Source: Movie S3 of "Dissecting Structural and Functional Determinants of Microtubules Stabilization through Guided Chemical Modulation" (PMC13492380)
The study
The authors compare paclitaxel (PTX), a drug that stabilizes microtubules, with PTX derivatives, and test how microtubules stabilized by each compound serve motor proteins and the microtubule-associated protein Tau.

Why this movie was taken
It is one of a set of live-cell recordings of a motor-binding probe under different compounds; this one is the PTX condition (1 µM), with a DMSO vehicle movie in the same set. The cells are non-differentiated human SH-SY5Y neuroblastoma cells. They were given Cy5-DBP, a peptide carrying the sequence that recognizes dynein light chain LC8 and labelled with the dye Cy5, used to follow dynein-linked (retrograde) transport. Red is taken to be Cy5-DBP; the grey image appears to be transmitted light, though the paper does not say so. Single panel, confocal microscopy, two-layer z-stacks recorded every 1.793 s for about 3 min; the printed clock reads min:s. Scale bar 10 µm.

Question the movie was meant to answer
How do the Cy5-DBP particles move in cells treated with PTX, in terms of how far and how fast they travel?

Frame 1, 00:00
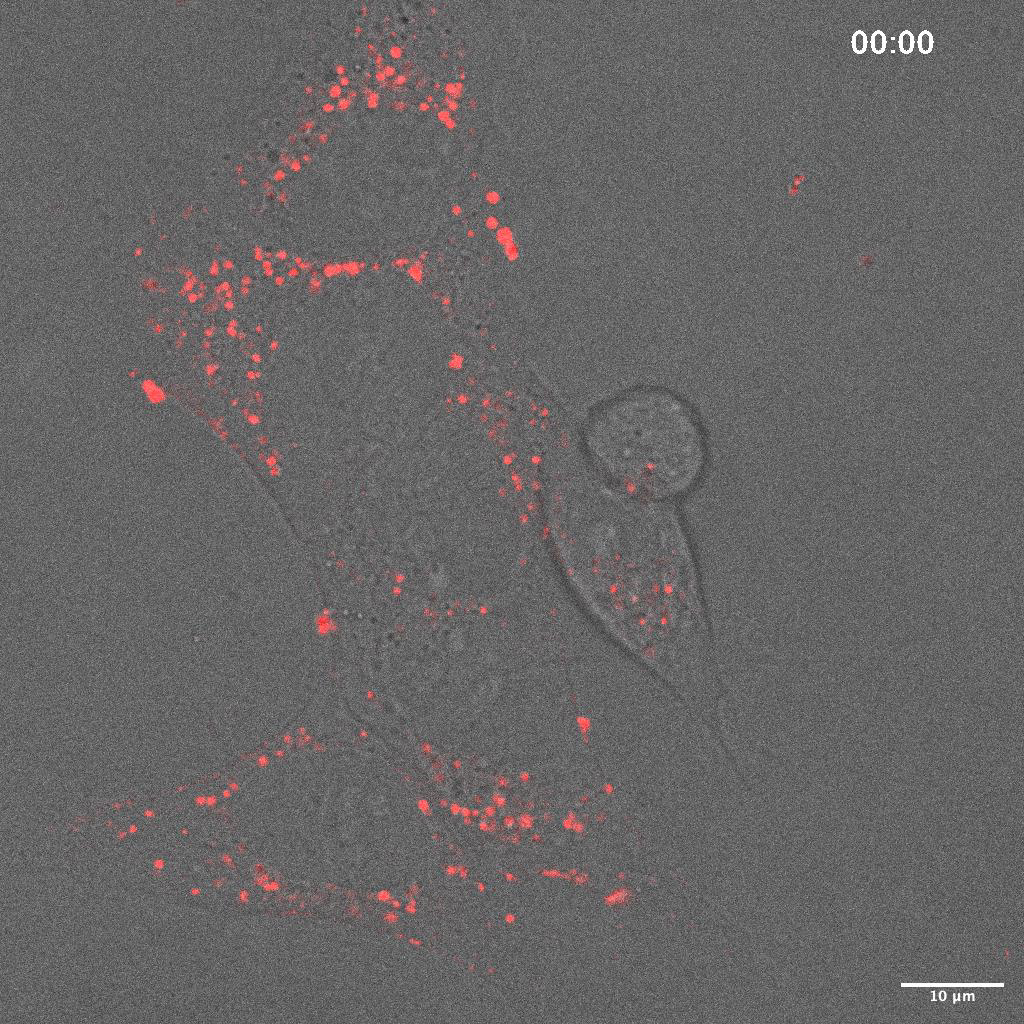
Dynein carries cargo along microtubules toward their minus ends, usually toward the cell centre, while most kinesins pull the other way. LC8 is a small dimeric light chain that binds dynein's intermediate chain and many other partners, so Cy5-DBP should report dynein-linked cargo, though not exclusively. Paclitaxel binds β-tubulin within the polymer and suppresses microtubule shrinkage. In other cells it often bundles microtubules and frees them from the centrosome. The movie asks whether tracks altered in this way still support long, fast runs.

At the start, these flattened neuroblastoma cells hold Cy5-DBP in discrete round puncta, mostly about 0.5–1 µm across by the scale bar. That is far larger than a single motor complex, so each is probably a vesicle, perhaps endosomal or lysosomal, carrying many probe molecules. Puncta crowd the cytoplasm around large probe-poor areas, probably nuclei, and extend to cell margins and tapering ends, where some form larger clumps. They do not converge on one obvious centre, which would fit a disorganized array or simply cargo moving both ways. The short rows may follow microtubule bundles or cell borders, since the microtubules are unlabelled. One neighbouring cell is rounded, whether from mitosis, poor attachment or drug stress is unclear. A single frame cannot show which puncta are moving.

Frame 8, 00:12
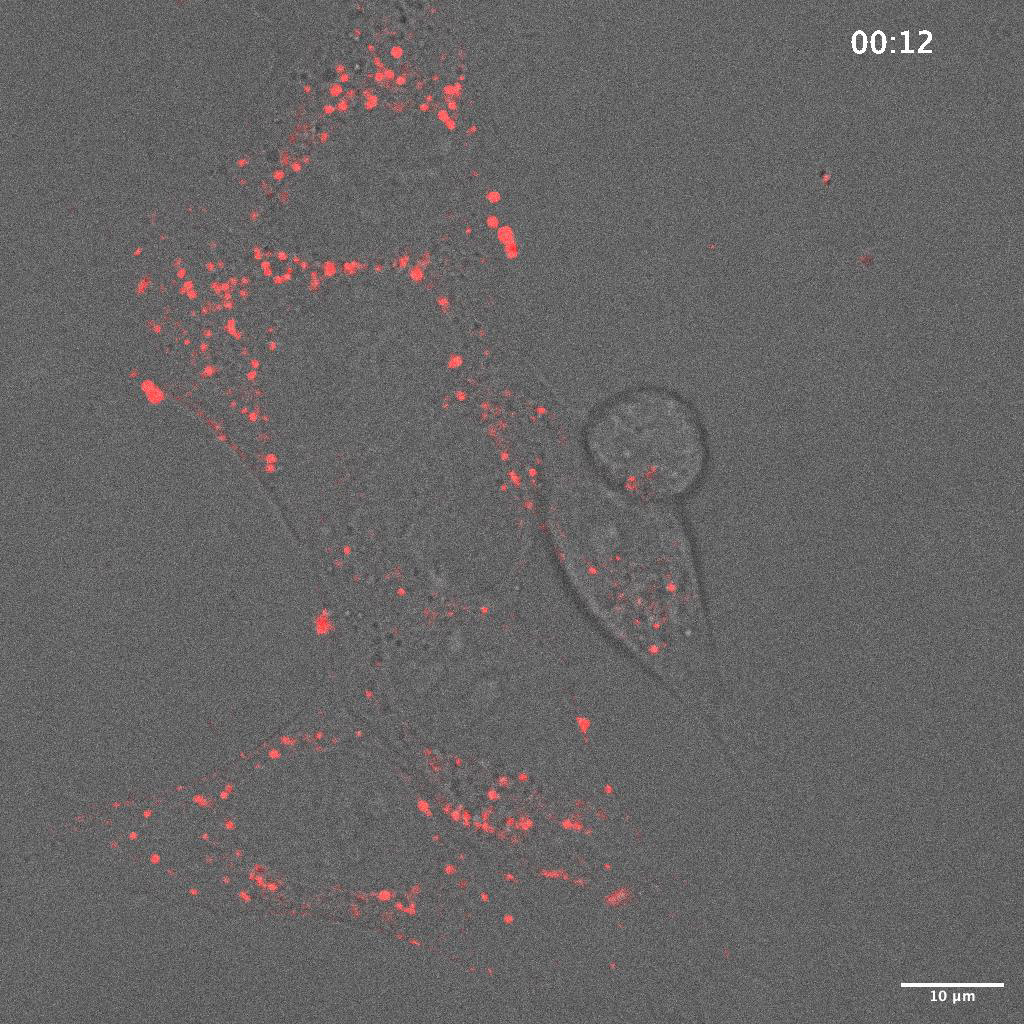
Over these 12 s, most of the Cy5-DBP vesicles shuffle locally, by a fraction of a micrometre to roughly 1 µm, but a few already make directed runs. In the tapering end of the lowest cell, one vesicle travels about 2.8 µm toward the nucleus between 00:05 and 00:12, near 0.4 µm/s. In the cell bordering it, another leaves the side of a fixed clump in the distal process and covers about 3.3 µm from 00:03, steadily and toward the cell body, while the clump stays put. Such straight, selective movement fits motor transport better than drift or jostling. Both head inward, which would suit dynein, but the microtubules are unseen and paclitaxel can alter their polarity. None of these runs approaches the 10 µm that a motor moving freely at about 1 µm/s, a typical speed in other cells, could cover, so pauses, crowding or opposing motors may slow the cargo. Without the DMSO movie the drug cannot be singled out.

The large clumps at cell margins and tips barely move, so they are probably anchored or trapped accumulations. By contrast, the row between the two upper cells partly separates into distinct puncta, showing that it was made of individual vesicles. A punctum that brightens in the central cell may have entered the focal plane rather than been newly formed.

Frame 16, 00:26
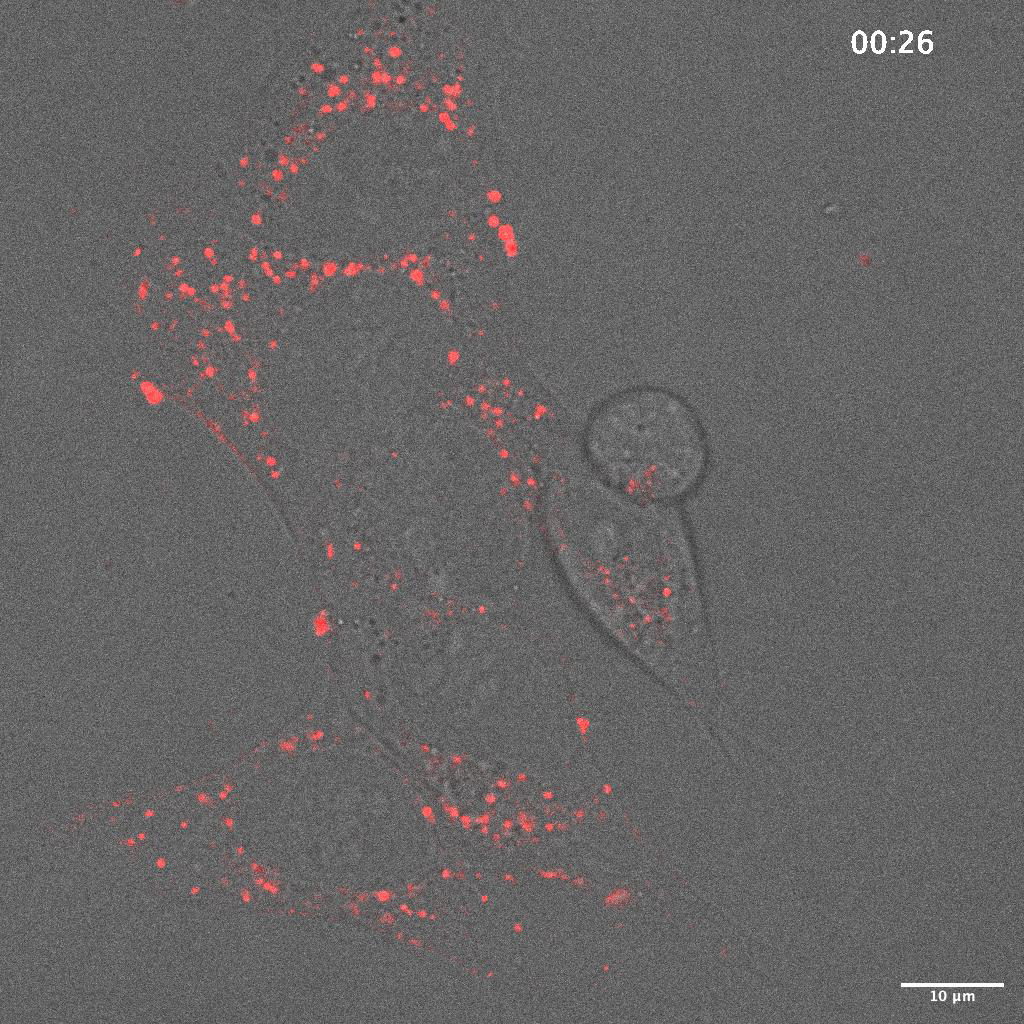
Dynein-linked cargo adds two clear short runs while most vesicles around the nuclei keep trading places with their neighbours. Along the lowest cell's upper margin, a bright vesicle moves about 2.1 µm toward the nuclear region between 00:12 and 00:17, near 0.4 µm/s, then stops beside a neighbouring vesicle. In the cell bordering the lowest one, another holds still until about 00:17, then travels about 2.8 µm toward that cell's perinuclear cargo by 00:26, near 0.3 µm/s. A pause followed by steady travel suggests a motor engaging, though neither motor can be named without visible tracks.

On the side of the central cell nearest the spindle-shaped cell, a faint, blurred patch of Cy5-DBP resolves into a loose group of distinct vesicles. They probably spread slightly or rose into focus, since new cargo seems unlikely to form in seconds.

In the lowest cell, one isolated punctum shifts about 1.2 µm at a net rate near 0.1 µm/s, well below motor speed and steady enough to be slow carriage by cytoplasm. The clumps at margins and tips still hold their positions, which strengthens the case for anchoring or trapping. Directed transport therefore occurs on paclitaxel, but over a few micrometres at a time.

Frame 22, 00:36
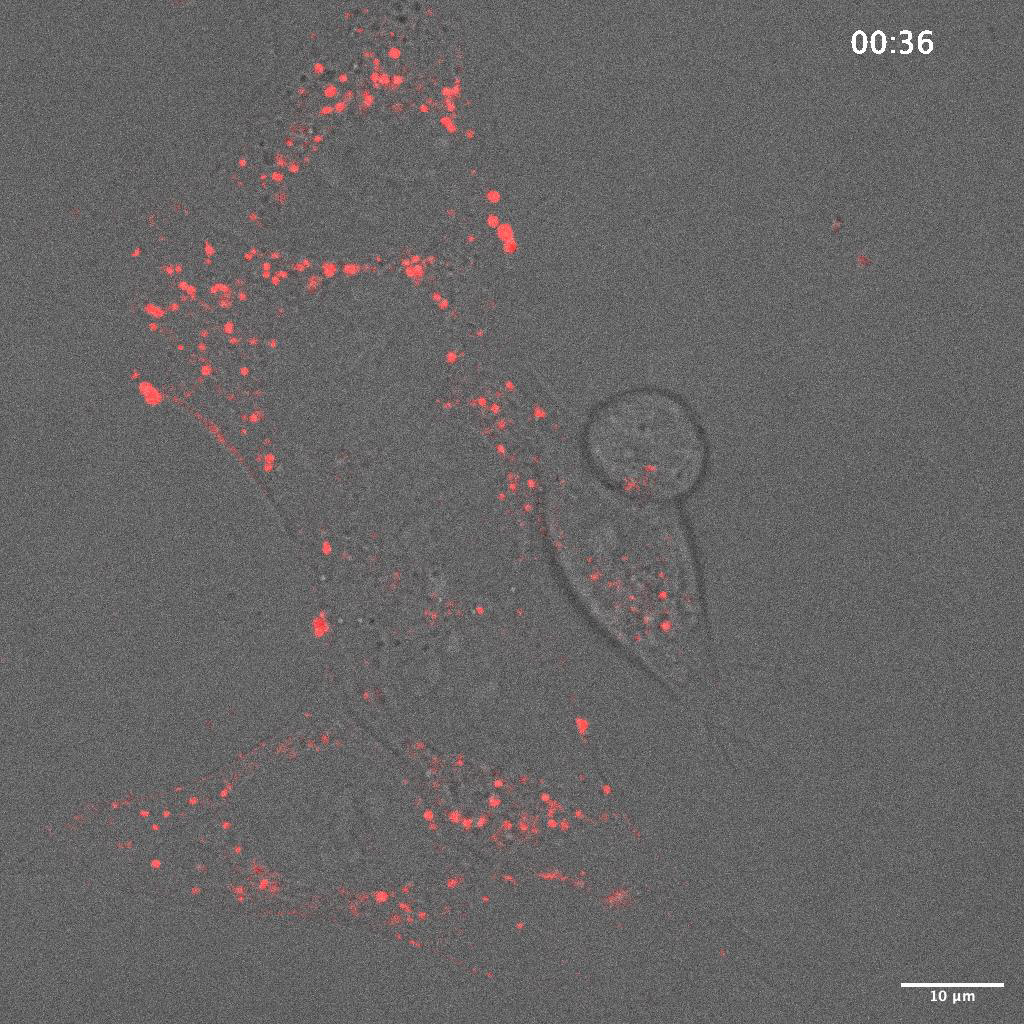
Dynein-linked cargo in the outer lobe of the central cell now joins the moving minority. One vesicle, or a small cluster of them, near the free margin creeps about 2 µm in 10 s, keeping roughly the same direction along the edge before shifting inward and merging with a neighbour. Most of this comes after 00:30, when it moves near 0.3 µm/s, slow for dynein or kinesin but steadier than random jostling. It could be motor transport against drag or opposing motors, or passive carriage by cytoplasm. Without visible microtubules, "retrograde" cannot be assigned.

Nearby, several vesicles gather into an arc. In a pair farther down the lobe, one vesicle closes about 0.9 µm onto its nearly still partner, so even adjacent cargo moves independently. The group beside the spindle-shaped cell also rearranges. A vesicle beside the uppermost nucleus fades in place, probably leaving focus.

The margin and tip clumps and the row between the upper cells stay put. Mobility on paclitaxel is therefore uneven, with short, slow displacements beside nearly fixed cargo.

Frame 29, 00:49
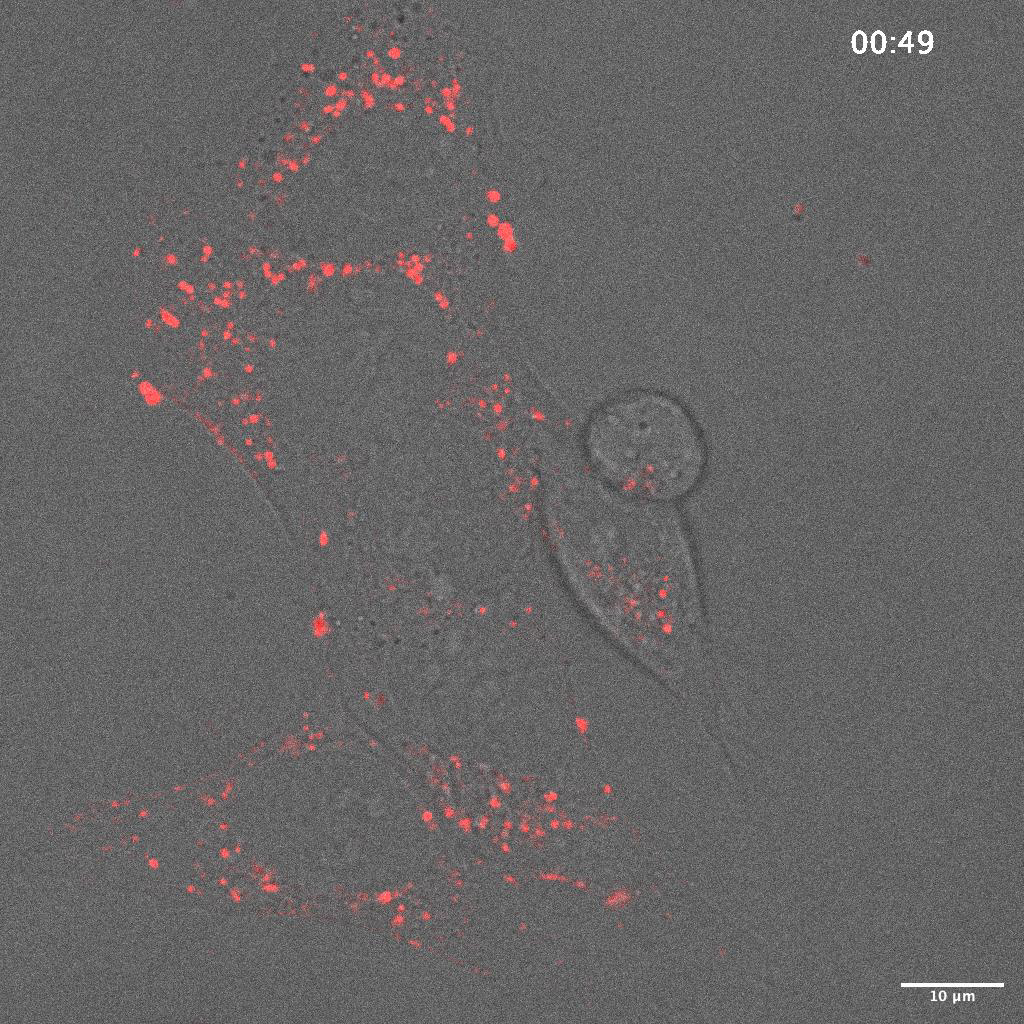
Dynein-linked cargo at the outer edge of the central cell continues inward. The vesicle cluster that crept along the margin earlier moves a further 2 µm or so into the lobe by about 00:47. It moves slowly at first, covers roughly 1 µm in under 4 s, then stops and slips back by about 0.5 µm. This uneven pace suits brief motor engagement broken by pauses better than steady drift. The recoil suggests an elastic tether or an opposing pull, although cytoplasmic movement remains possible. Inward motion would suit dynein, but paclitaxel can reorganize microtubule polarity and the tracks are unseen.

Farther along the same margin, an elongated punctum slides about 1 µm along the cell edge, mostly in the last few seconds, so smaller cargo at the edge is free to move. The largest clumps at the tips and beside the uppermost cell still hold.

The dense row between the two upper cells loosens at one end into separate vesicles without moving as a whole. Short, intermittent steps thus occur on paclitaxel, but no clear long, fast run appears.

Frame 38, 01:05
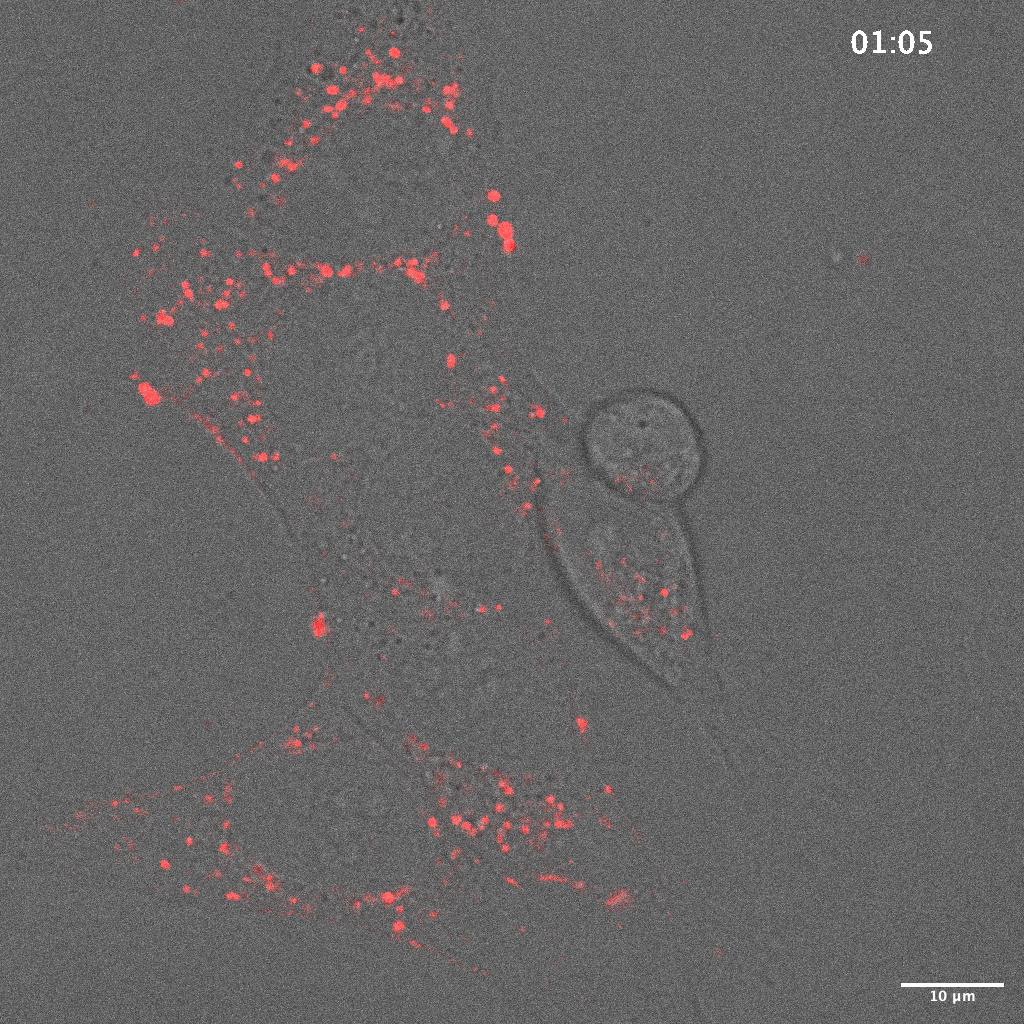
Dynein-linked cargo makes a few short directed excursions while most of the population keeps shuffling locally. In the lowest cell, a small vesicle leaves the side of a fixed clump beneath the nucleus at about 00:54, covers about 2.7 µm along the cell in 7 s, near 0.4 µm/s, and stops. The clump does not follow, so cell drift cannot explain it; a motor engaging and then pausing probably can.

In the lower part of the central cell, another vesicle barely moves until about 00:56, then approaches a stationary neighbour by roughly 2.5 µm, fastest near 00:56–00:59. It slows beside the neighbour, perhaps meeting an obstacle or tether.

In the spindle-shaped cell, a second vesicle appears about 1.5 µm from a nearly stationary one at 01:03 and lies about 2 µm from it, toward the outer flank, by 01:05, as the stationary one dims. It may have split off and run outward, or risen into focus, so it is weaker evidence for transport.

The edge vesicle that slid along the margin earlier disappears between 00:54 and 00:56. It may have left focus or run too fast to follow. Larger margin clumps remain fixed. Paclitaxel-treated cells thus permit brief motor-like runs, but a long one is still not evident.

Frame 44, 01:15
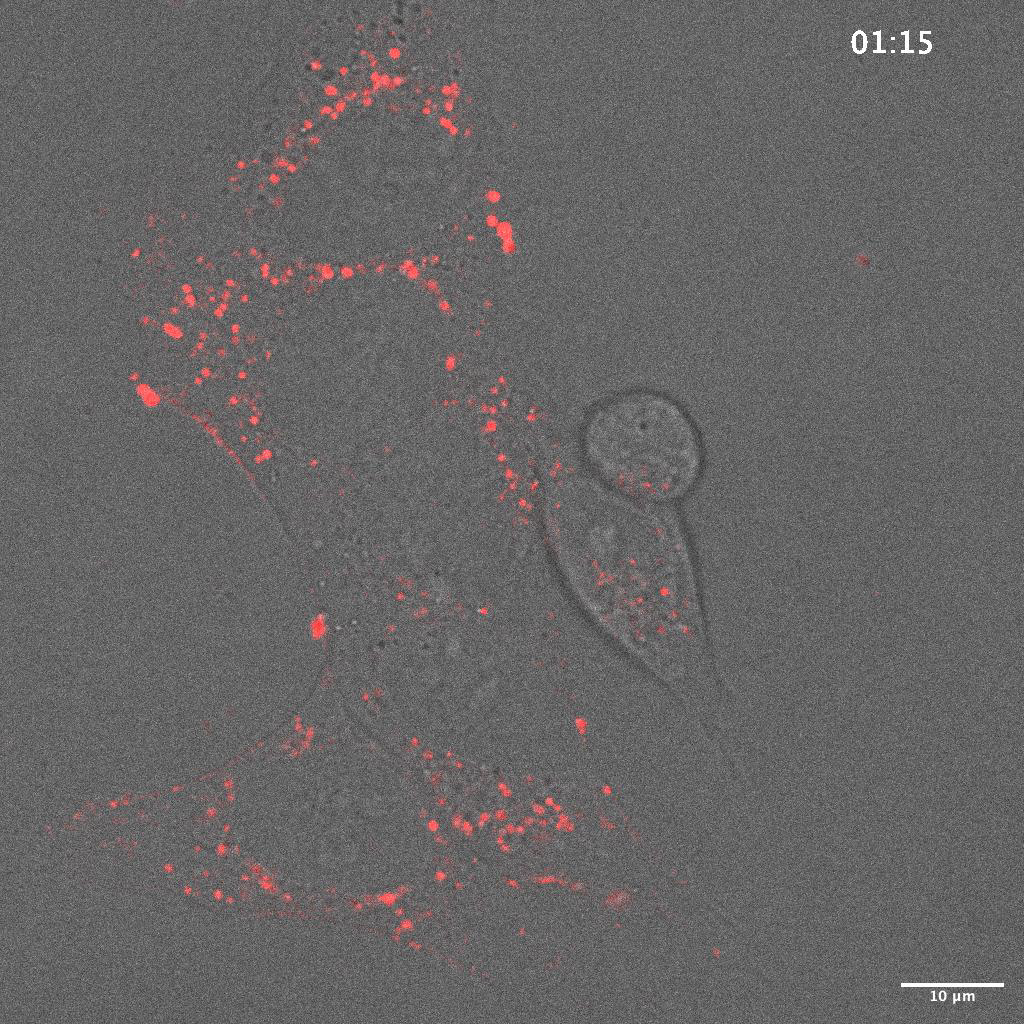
Dynein-linked cargo now shows a clear reversal. In the tapering end of the lowest cell, a bright, isolated vesicle rests until 01:06, moves about 1.7 µm toward the tip in under 4 s, then returns to its starting point by 01:13. Most of the return takes a single frame interval, near 0.9 µm/s, so motor-like speed is reached, if only briefly. Two opposing motors on one track, or one motor on oppositely oriented microtubules, could do this; an elastic tether pulling the cargo back is a third possibility.

In the outer lobe of the central cell, the cluster that crept inward earlier hardly moves until about 01:10. It then travels roughly 1.4 µm obliquely into the lobe over 5 s, near 0.3 µm/s, and lengthens along its path. The big anchored clump at the adjacent corner stays put, so the cell itself is not sliding. A motor starting to pull, with cargo dragging behind, fits this delayed start, though local cytoplasmic flow could do the same.

In the spindle-shaped cell, a bright vesicle near the outer flank dims with little displacement, more likely leaving focus than travelling on. The row between the upper cells holds. Movement under paclitaxel still looks brief and intermittent.

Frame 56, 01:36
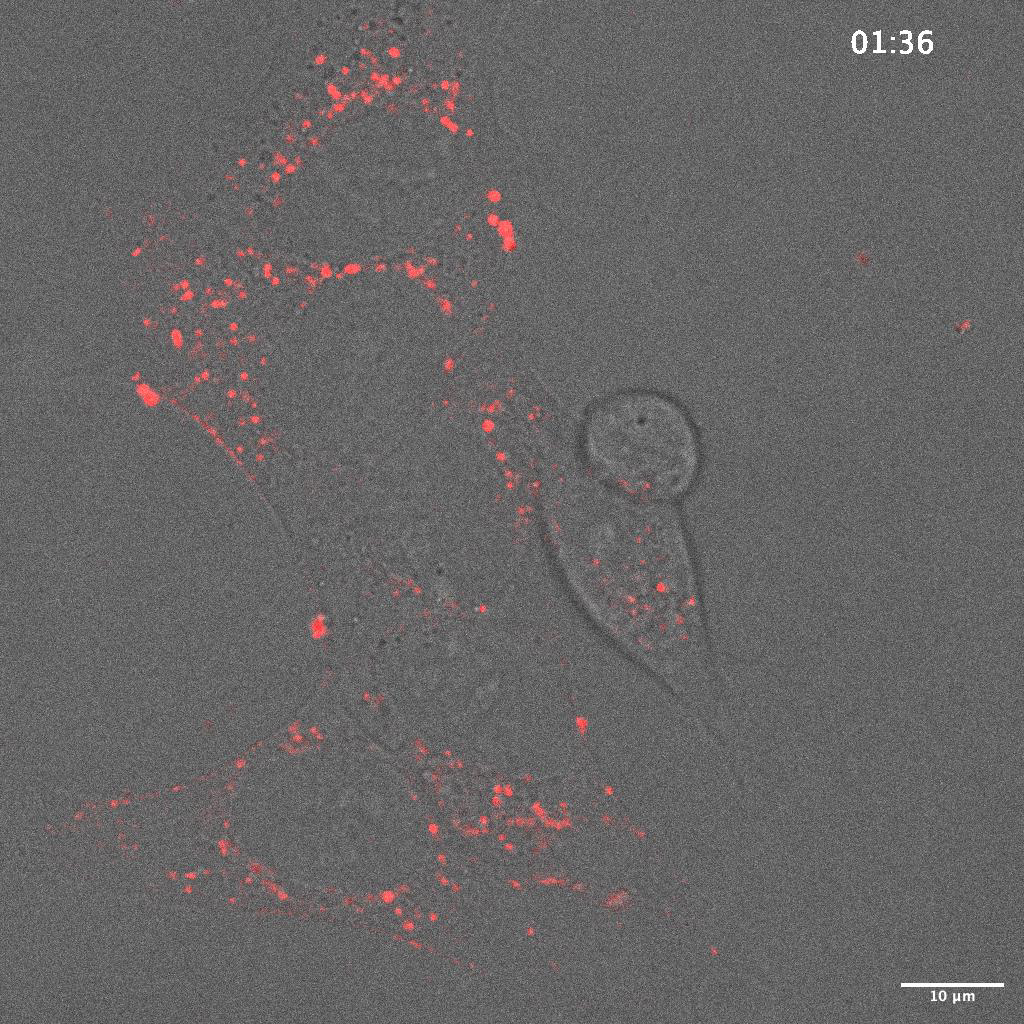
Dynein-linked cargo is still rearranging more than it travels, and this is a quiet stretch of the recording. In the cell bordering the lowest one, the crowded vesicles beside the nucleus trade places as separate puncta until about 01:33. By 01:36 several line up as a short oblique band with a blurred streak alongside. They may be sharing a track or moving during the scan, but a focus change could also do this, so it is not yet evidence of directed transport. Across the border, the group at the lowest cell's upper margin loosens over roughly 1 µm.

In the outer lobe of the central cell, the elongated vesicle cluster creeps on inward until about 01:24, then halts and swings its long axis, ending less than 1 µm from where it was 21 s earlier. Such pivoting probably reflects a local tether or competing motor pulls rather than a sustained run.

The large margin clumps and the row between the upper cells hold position. Motion remains local a minute and a half into the paclitaxel recording, with no run of several micrometres standing out.

